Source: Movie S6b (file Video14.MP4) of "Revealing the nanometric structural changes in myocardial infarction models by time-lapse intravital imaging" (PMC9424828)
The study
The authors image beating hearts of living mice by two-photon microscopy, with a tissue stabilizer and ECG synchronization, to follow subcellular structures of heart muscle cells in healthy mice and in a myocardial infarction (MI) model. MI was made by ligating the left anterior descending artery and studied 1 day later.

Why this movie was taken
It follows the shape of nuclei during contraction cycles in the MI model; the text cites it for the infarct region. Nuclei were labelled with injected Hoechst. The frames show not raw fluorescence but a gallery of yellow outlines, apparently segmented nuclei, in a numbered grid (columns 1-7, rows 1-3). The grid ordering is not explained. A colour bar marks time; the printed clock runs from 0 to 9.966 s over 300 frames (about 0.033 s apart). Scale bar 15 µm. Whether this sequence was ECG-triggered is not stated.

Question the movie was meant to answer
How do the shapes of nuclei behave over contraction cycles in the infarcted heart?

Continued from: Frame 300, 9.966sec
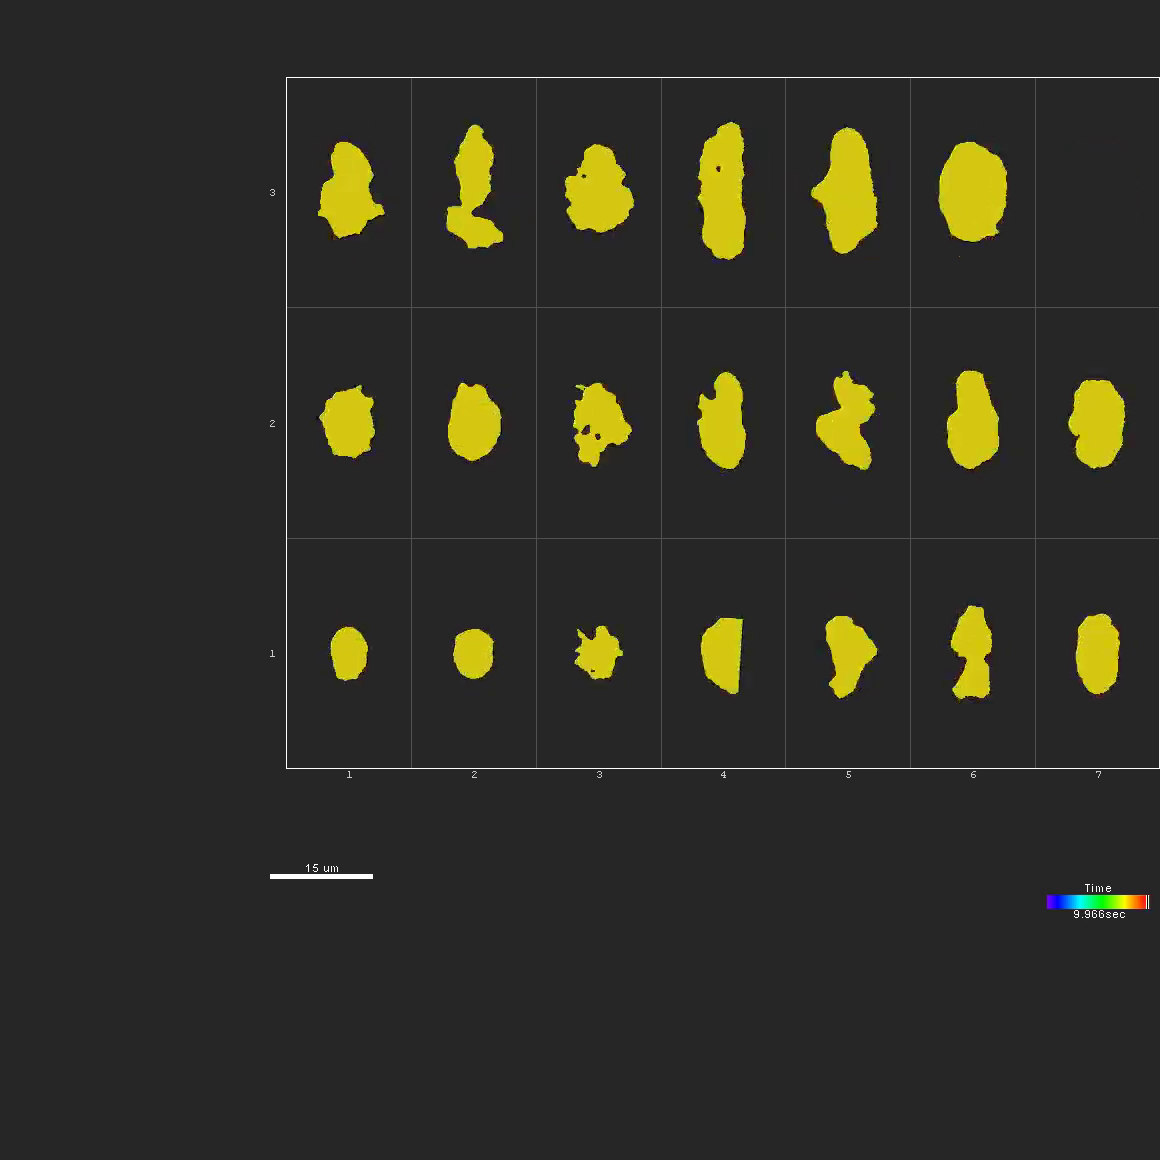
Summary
In living heart muscle, shortening sarcomeres compress each myocyte nucleus along the fibre and widen it, and relaxation restores it. One day after infarction, muscle that no longer contracts is probably moved and stretched by the surviving wall, so its nuclei should be deformed mainly passively.

From 0 to about 4.1 s, two to ten nuclei are detected, and their shapes cycle about every 0.5 s. Slender profiles (about 13 by 5 µm) become short and broad (about 9–10 by 6 µm), then for a few frames very long (20–30 µm), as at 2.83, 3.37 and 3.97 s. Detections fall and recover in the same rhythm. From about 4.1 s twice as many nuclei are seen, and this shape cycle fades, though counts still swing until about 5.5 s. From about 5.2 to 5.6 s profiles become larger (about 45 to 64 µm²). Brief long profiles then recur at multiples of about 0.167 s, with perforated masses at 8.37, 8.70 and 9.67–9.70 s. At 9.6 s counts jump, reaching 20–21 by the end.

The half-second cycle is probably ventilation and the 0.167 s cycle the heartbeat, both shifting the wall. No nucleus shows progressive breakdown. Myocytes cannot be distinguished from other Hoechst-labelled cells.

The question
The movie answers this partly: nuclear shapes in the infarct do vary rhythmically. The early cycle has the form of squeezing and release. But it is slow for a mouse heart, and its 20–25% shortening exceeds the 7% measured in isolated beating myocytes (PMC12611788), so wall motion and changing samples of nuclei probably contribute much of it. In another ventilated mouse heart, breathing ran at 2 Hz and beats at about 5 Hz (PMC6079295). In the later 6 Hz rhythm, typical length rises only from about 12.3 to 13.3 µm while width stays near 6 µm, with no rounding at each beat.

The study's healthy companion (S5c) differs. Four or five followed nuclei broaden about every 0.133 s, from about 5.5 to 7.8 µm, and the ratio of length to width falls from about 3 to 1.8. The weaker, beat-timed lengthening here suits muscle that is pulled more than it contracts. However, the galleries are built differently, outlines here do not follow individuals, and profile area also changes with the beat in healthy tissue, so motion contributes there too. Loss of nuclear strain is suggested, not measured.

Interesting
First, the half-second rhythm dominates the first 4 s and then fades from the shapes here, yet nuclear area in the infarct companion (S6a) cycles at 2 Hz throughout its 10 s. The tissue may have settled against the stabilizer, or a different level or set of nuclei may be shown after 4.1 s. I am confident of the rhythm and moderately confident of ventilation. Recording ECG and ventilator pressure with the images, or pausing the ventilator, would test it.

Second, brief lengthening at each beat could be passive stretch of dead muscle by the surviving wall, known as systolic bulging in ischaemic hearts (PMC9579492), or distortion as tissue moves with the scan. Width does not clearly shrink as length grows, so I favour distortion. Following single nuclei with the scan direction turned by 90 degrees would separate them.

Third, perforated masses come and go within one or two frames (8.37, 8.70, 9.67–9.70 s), about whole numbers of beats apart, and T-shaped outlines recur (9.633, 9.966 s). Crowded or touching nuclei swept into view are likelier than breaking-up chromatin; confidence in damage is low. Raw Hoechst volumes, with myocyte (PCM1) and leukocyte markers and TUNEL on the same region, would test it.

